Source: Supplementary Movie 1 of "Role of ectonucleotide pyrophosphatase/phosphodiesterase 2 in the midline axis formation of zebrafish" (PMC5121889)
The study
The authors inject mRNA for enpp2 (autotaxin), the main enzyme making the signalling lipid lysophosphatidic acid (LPA) outside cells, into 1–4 cell zebrafish embryos and test what excess enpp2 does to early development.

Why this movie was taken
It is one of a pair of time-lapses of cell movement, one of a wild-type embryo and one of an enpp2-injected embryo. This is most probably the wild-type control (Tübingen strain), judging from the order of the movies and figure panels; neither the caption nor the frames state the condition. The embryo was injected with H2B (frames labelled H2B-GFP), so green marks cell nuclei. The meaning of the blue is not stated. There is a single panel, a 3D view of an image stack inside a gridded box; the grid scale is not given. Imaging starts at tail bud stage, 10 h post-fertilization. The printed clock runs from 10:00 to 18:15 (hours:minutes), with one stack every 15 min, 34 frames.

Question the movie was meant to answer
How do cells move and become arranged in the embryo during the period of midline formation?

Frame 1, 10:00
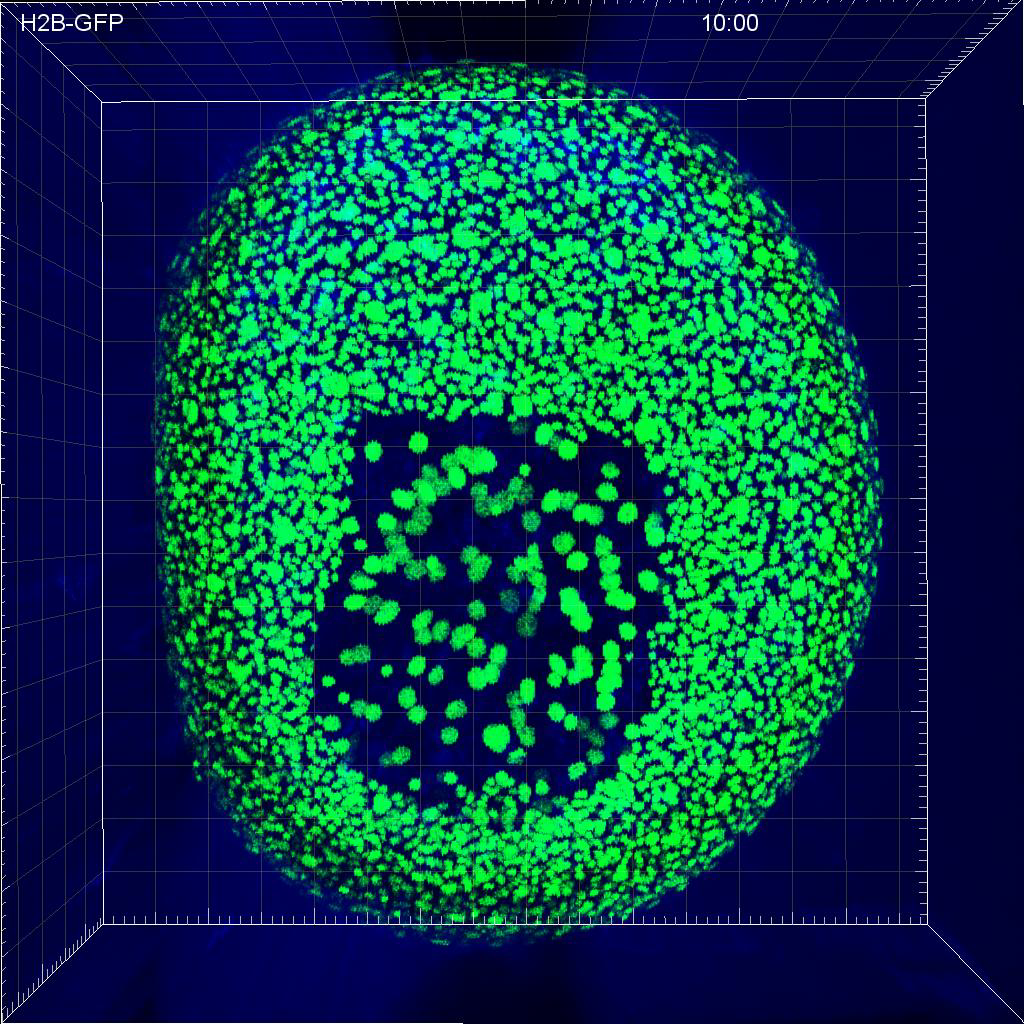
A zebrafish embryo is in late epiboly here: its blastoderm has spread over all but one patch of the yolk, and its cells are being organised into a body axis. Normally, lateral cells converge toward the dorsal midline and intercalate there, narrowing and lengthening the tissue that forms notochord, neural keel and flanking somites. Beneath the deep cells lies the yolk syncytial layer, whose nuclei share one cytoplasm; over them stretches the thin enveloping layer. Autotaxin makes LPA outside cells, and LPA receptors can alter Rho activity, adhesion and motility, so excess enzyme could disturb convergence. This embryo, probably the wild-type control, supplies the normal pattern of movement. H2B-GFP marks chromatin, so it reports nuclear positions but not cell borders or identities.

At 10:00, thousands of nuclei form a dense coat around the yolk, with no distinct midline, paired somite blocks or raised axis visible on this face, so dorsal and anterior cannot be assigned from this frame. The coat is interrupted by a large window, nearly half as wide as the embryo, holding only scattered, mostly larger nuclei, some in short chains. These are probably yolk syncytial nuclei, perhaps mixed with enveloping-layer nuclei, over yolk the deep cells have not yet covered. Their uneven brightness suggests different depths, and a stack that misses the embryo's nearest surface could also create this window. Later frames should show whether cells move across it.

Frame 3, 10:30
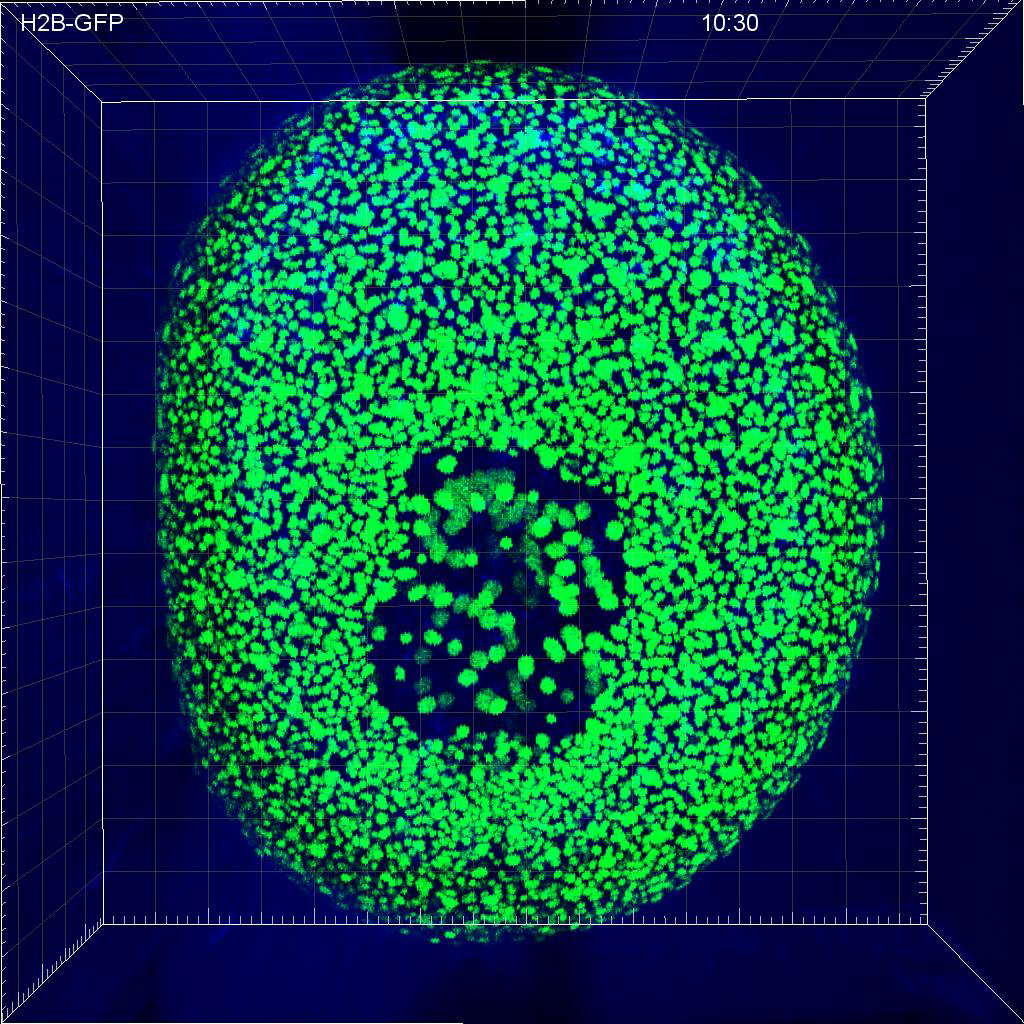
The sheet of cells is closing over the exposed yolk from every side. Between 10:00 and 10:30 the densely packed nuclei advance inward, and the open window shrinks steadily to roughly half its area while the embryo's outline hardly changes. This looks like the end of epiboly, with the window as a closing blastopore, so we are probably looking toward the vegetal pole.

The larger, sparse nuclei inside also draw together: their upper arc moves inward and compacts into a hazy cluster as the margin approaches. That fits yolk syncytial nuclei gathering ahead of the blastoderm, and it weakens the idea of a window made only by incomplete imaging depth. In zebrafish epiboly, a contractile actomyosin band in the yolk syncytial layer pulls on the attached enveloping layer, while deep cells follow; a similar pull may act here, though H2B-GFP cannot show it.

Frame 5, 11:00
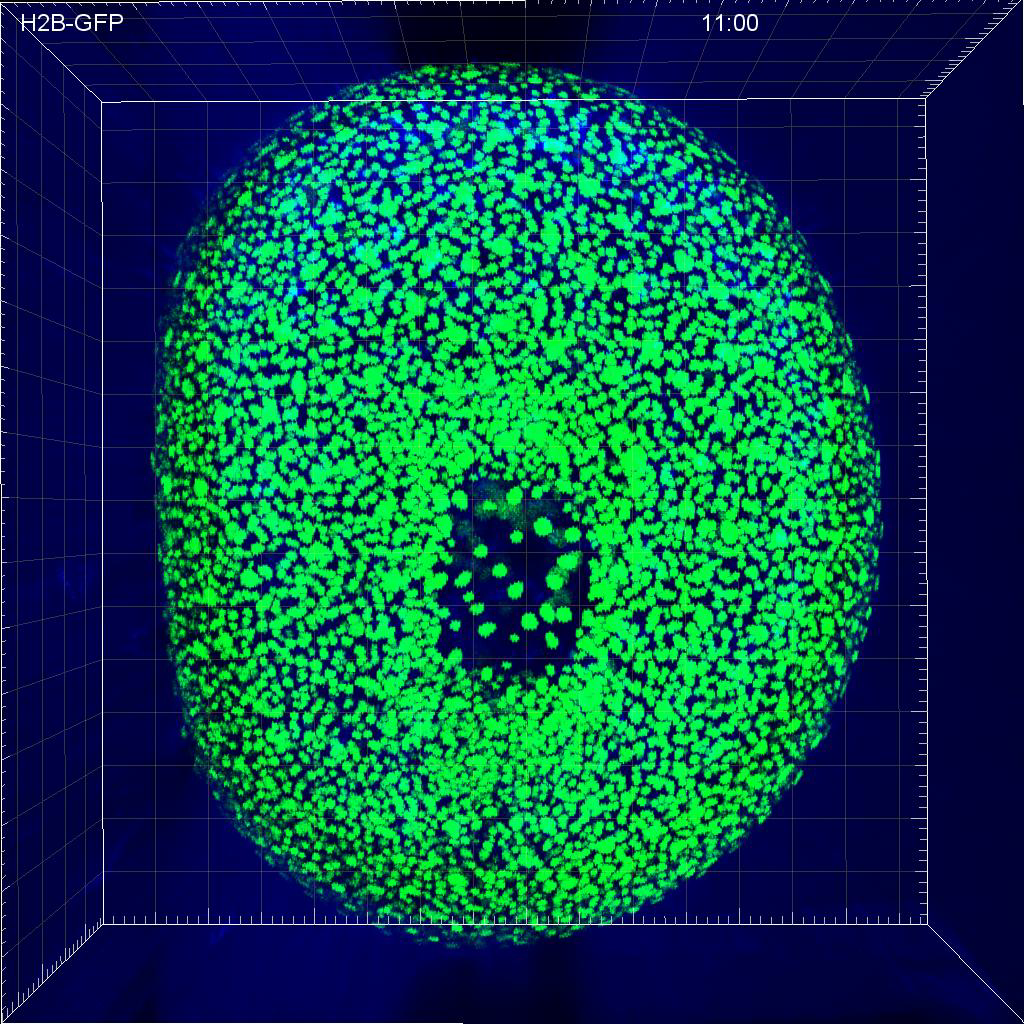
The deep cells keep closing over the yolk, and the opening falls to roughly 40% of its 10:30 area at a fairly steady pace. Closure is uneven around the ring: the left and lower edges move in about twice as far as the right and upper ones, though this alone does not identify dorsal.

The uncovered nuclei now seem to belong to two layers. The remaining sharp, well-spaced nuclei shift only modestly while the margin approaches, as expected of enveloping-layer cells already spanning the gap ahead of the deep cells. The hazier chains fade and largely disappear, fitting yolk syncytial nuclei moving deeper or being covered. The earlier reading of the sparse nuclei as mainly syncytial therefore looks too simple.

At standard temperature, zebrafish usually finish epiboly by about 10 h. This embryo lags its clock, perhaps from cooler conditions, handling or staging, so delay alone says nothing about treatment. Nuclei look crowded above and below the opening, but no distinct midline has formed.

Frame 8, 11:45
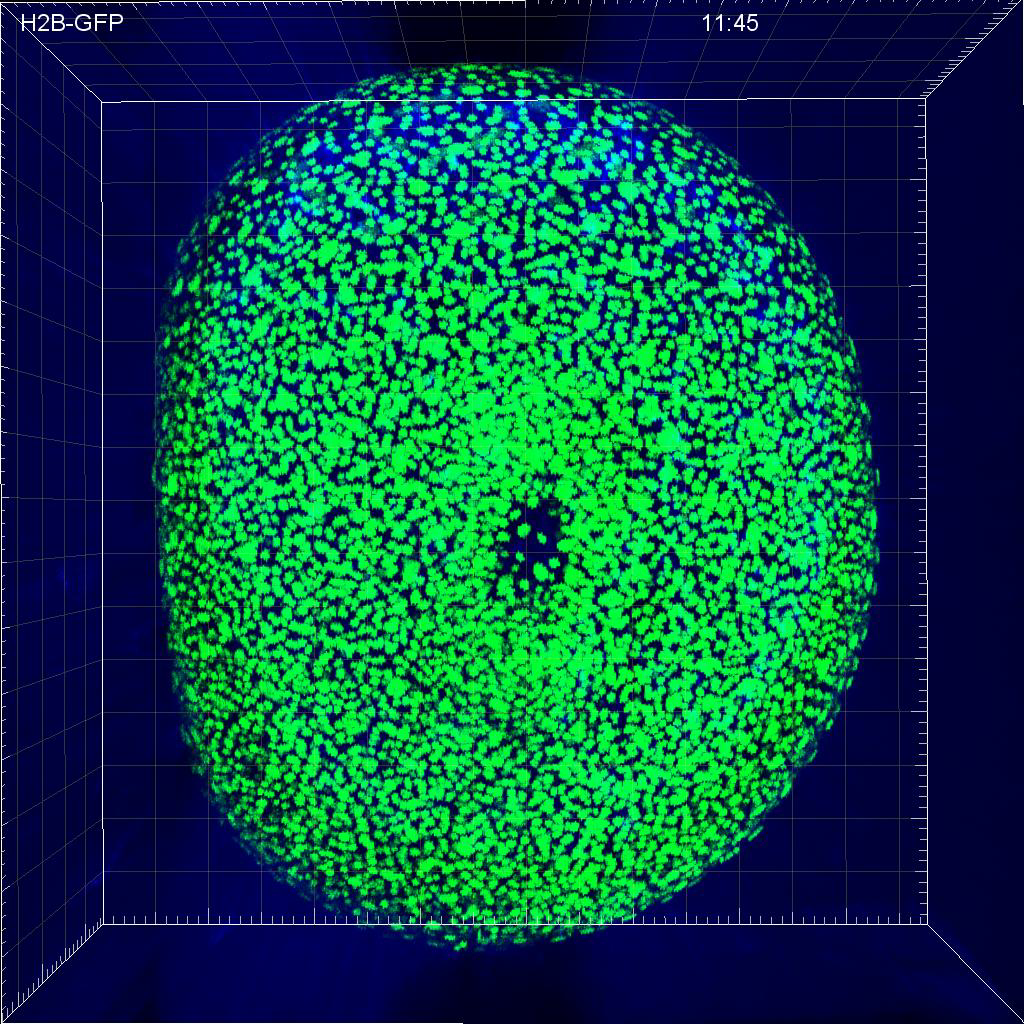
The deep cells are close to sealing the blastopore. Their margin keeps advancing at a fairly even pace, and the opening shrinks to about a fifth of its 11:00 area without fully closing. The ring still closes unevenly: the lower and left-hand margins do most of the travelling, while the upper and right-hand margins barely move.

The last five or six sharp nuclei keep about the same spacing until the deep cells reach them. This supports an enveloping layer that is already continuous over the gap, with deep cells sliding beneath it rather than sweeping it inward. The hazy nuclei have been gone since 11:15, as expected if yolk syncytial nuclei are now hidden.

The opening is becoming a slot between the two crowded zones. Those zones are probably dorsal and ventral margin cells that will meet in the tail bud, with convergence narrowing the sides, but nuclei alone cannot show which zone is dorsal. No distinct midline is visible yet.

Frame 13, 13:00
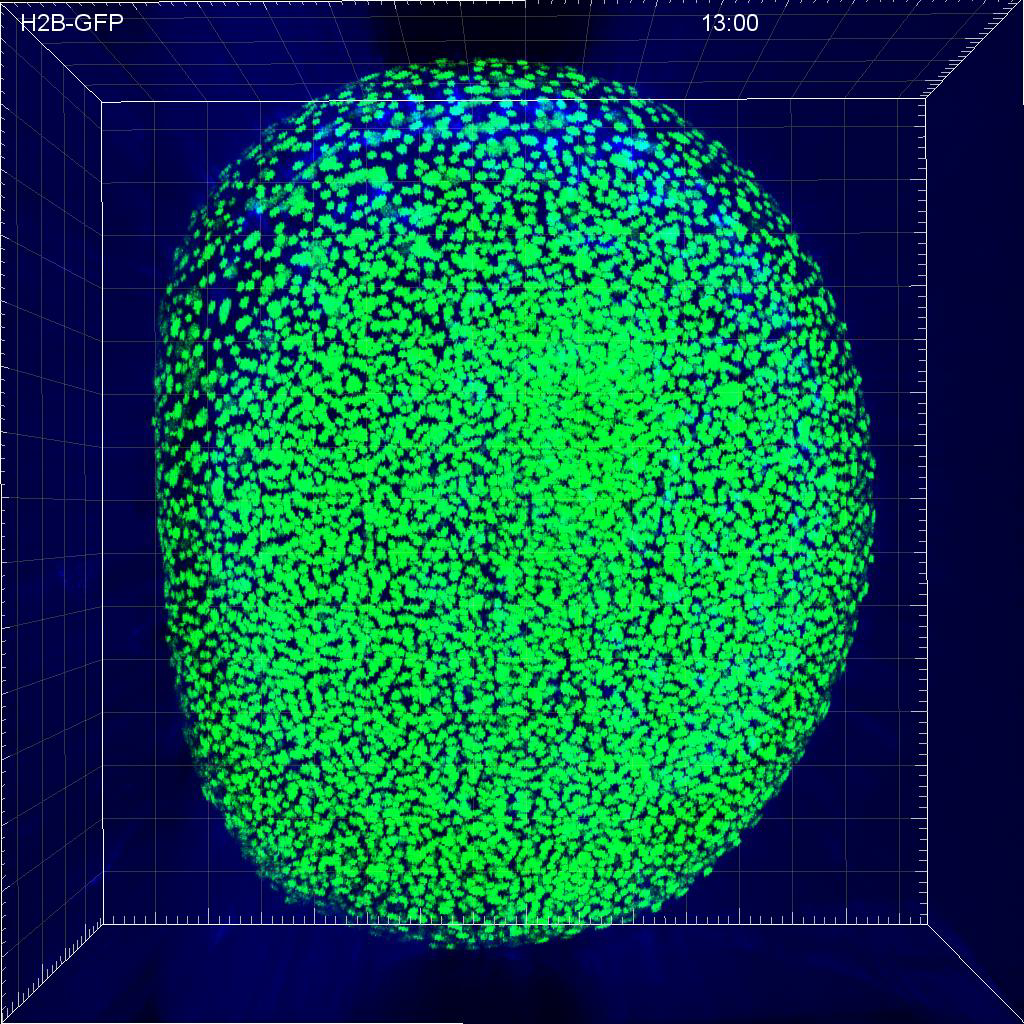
The deep cells have sealed the blastopore, and the embryo is moving from epiboly to tail bud formation. The opening narrows to a single visible enveloping-layer nucleus at 12:00, is only a slit by 12:15 and is gone by 12:30. The crowded zones on either side then draw together, and by 13:00 they form one broad dense patch, probably the tail bud, where margin cells pool as posterior progenitors.

Meanwhile, the upper face and left flank thin out, exposing larger, well-spaced nuclei, while the tissue below the patch stays densely packed. Deep cells are probably leaving ventral and lateral regions by convergence, uncovering the enveloping layer. This makes the upper face the likely ventral side, with the body axis forming below the patch. The patch also shifts up and rightward, consistent with the tail bud being pushed ventrally as the axis lengthens, although some whole-embryo rotation could contribute. A faint lengthwise gap below the patch may be an early midline, but no somite blocks are distinguishable.

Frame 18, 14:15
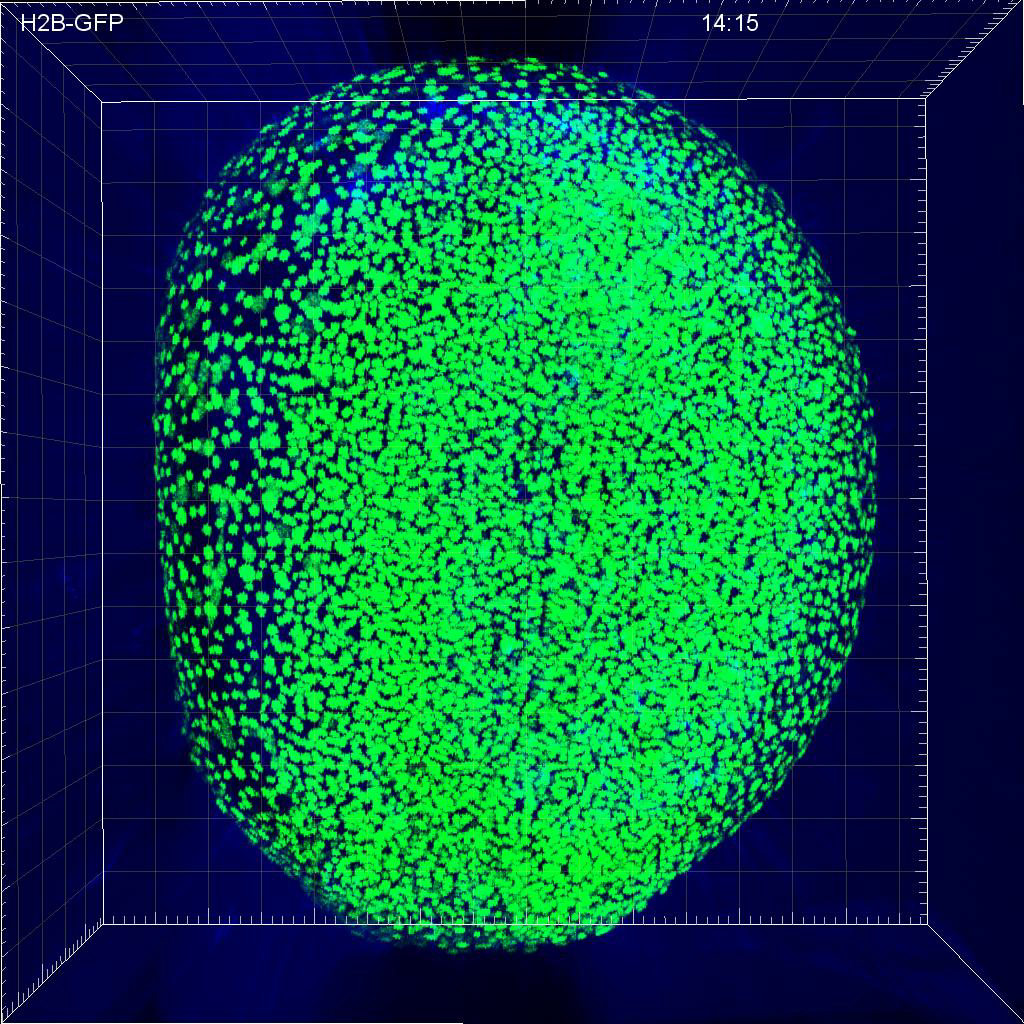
Deep cells are converging on the dorsal midline while the tail bud is carried along the yolk, so the axis lengthens as the flank empties. From 13:00 to 14:15 the dense patch moves steadily toward the presumed ventral side, and the tissue left behind it becomes a long field of packed nuclei. The left flank thins progressively: the edge of the dense tissue retreats toward the midline, leaving well-spaced enveloping-layer nuclei. Dim, hazy nuclei beneath them are probably yolk syncytial nuclei, visible again where deep cells have left. The opposite flank thins less, so slight rotation may add to the apparent movement.

The faint lengthwise gap has become a broken but more continuous furrow between two dense bands, supporting its reading as the midline. It probably marks the middle of the neural plate as lateral cells move inward to form the keel, though nuclei alone cannot exclude an underlying notochord boundary. No somite blocks are distinguishable; overlying ectoderm could hide them.

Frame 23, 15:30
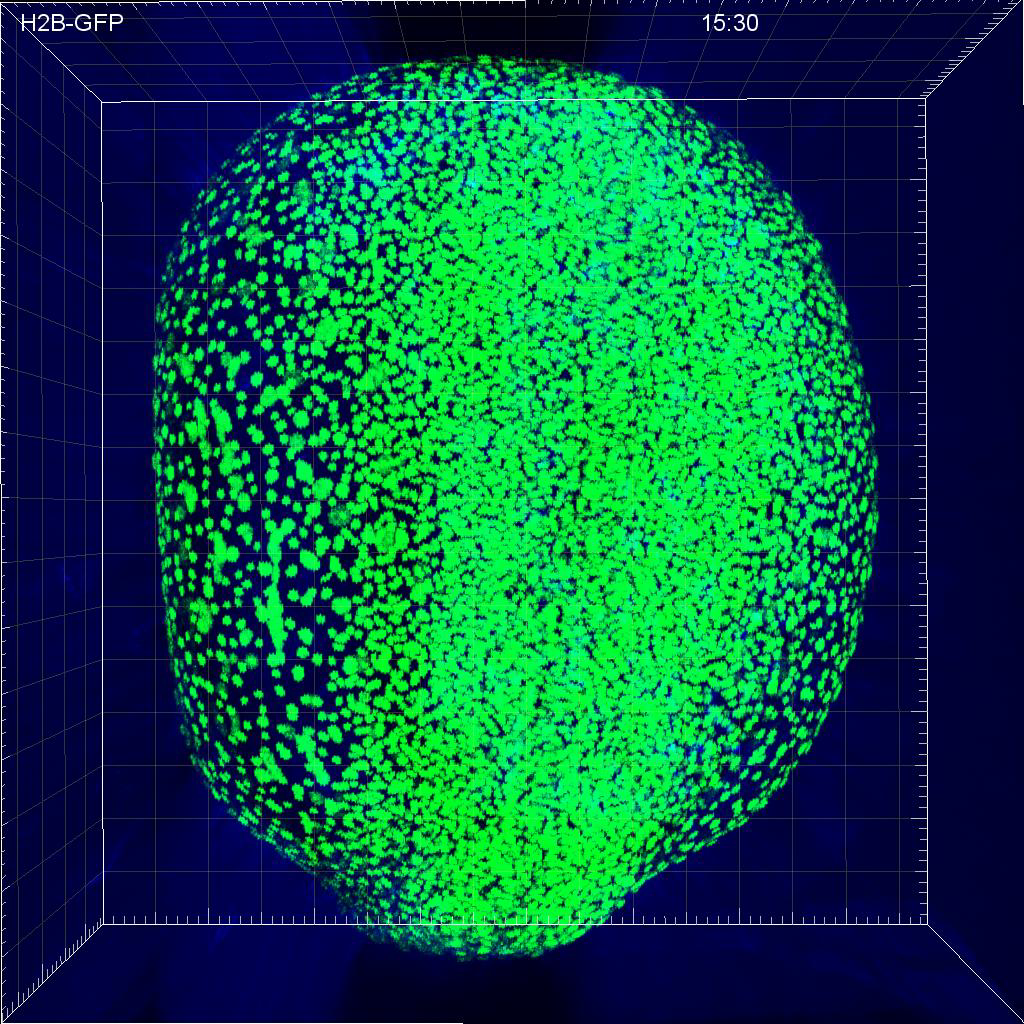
Convergence now gathers cells from both flanks into a narrower axis. The left edge of the packed nuclei keeps retreating toward the midline, and the lower right flank, which had lagged, opens steadily through this interval. A rightward turn may add to the shift, but rotation alone would not thin both sides.

The axis also gains a sharper left border: a tightly packed core beside a shoulder of more spaced nuclei. This is probably neural plate, with mesoderm beneath, meeting non-neural ectoderm. The midline furrow becomes harder to follow as the core crowds, fitting cells moving inward to build a neural keel, although nuclei cannot show infolding directly.

On the left flank, an elongated cluster parallel to the axis brightens and shifts medially, by about as much as the surface nuclei around it. It is probably yolk syncytial nuclei, which converge with the overlying cells in other zebrafish studies, though a turn of the whole embryo would also carry both together. The tail-bud patch reaches the upper rim, while the lower end narrows into a bulge, probably more anterior axis thickening in profile. Somite blocks remain indistinguishable.

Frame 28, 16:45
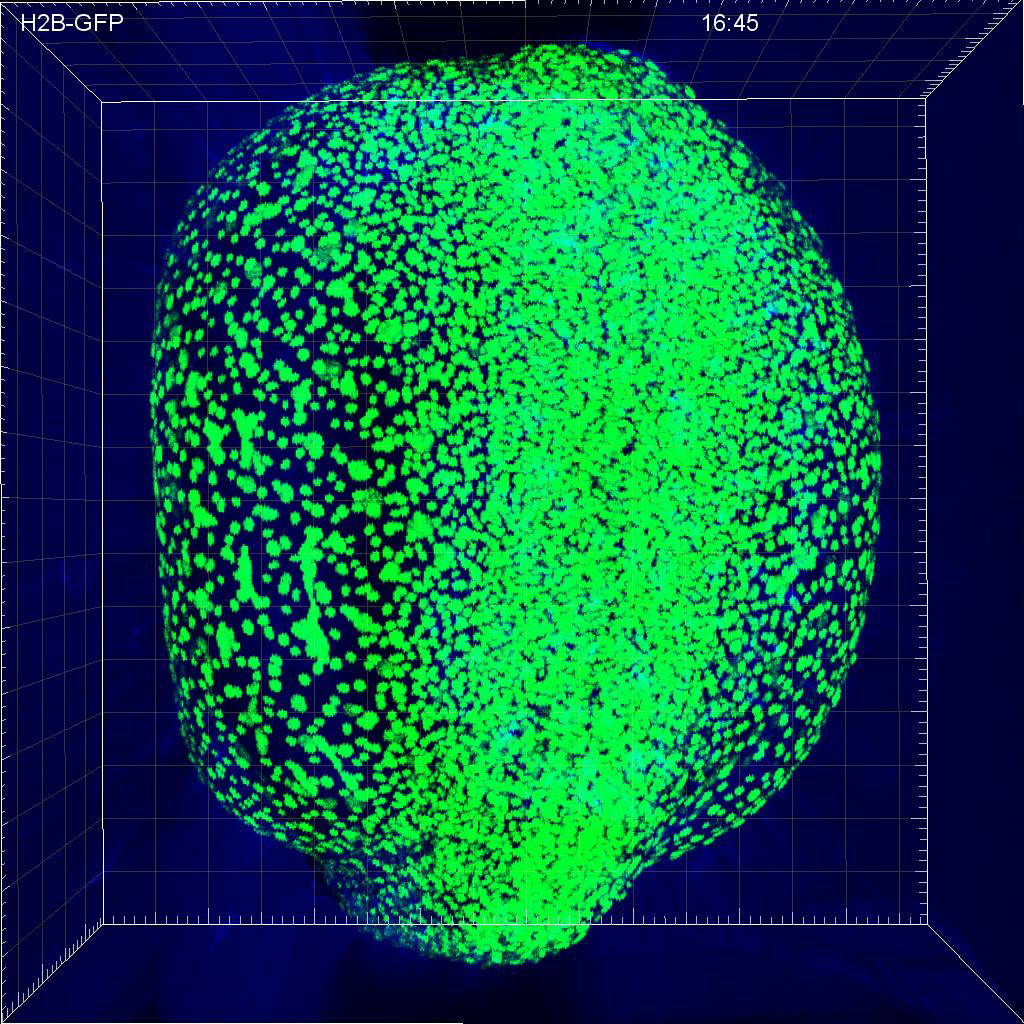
Convergence continues to compact the trunk into a narrower, thicker axis. The left border of the packed core advances medially while the right border stays put or edges inward, and the lower right flank thins further, so the core is narrowing rather than just turning with the embryo. The midline furrow is now barely traceable through the crowded nuclei. This is consistent with neural plate cells gathering into a keel above the mesoderm, though crowding could also hide a furrow that persists.

The axis also begins to stand out from the yolk at the posterior rim. A slight step there at 15:45 grows into a distinct bulge by 16:45, probably the tail bud and posterior trunk thickening in profile. At the opposite end, the dense tissue narrows within its bulge.

On the left flank, the presumed yolk syncytial clusters move medially by nearly as much as the core's border. They may be converging with the overlying tissue, but slight rotation could add to this. Somites remain indistinguishable.

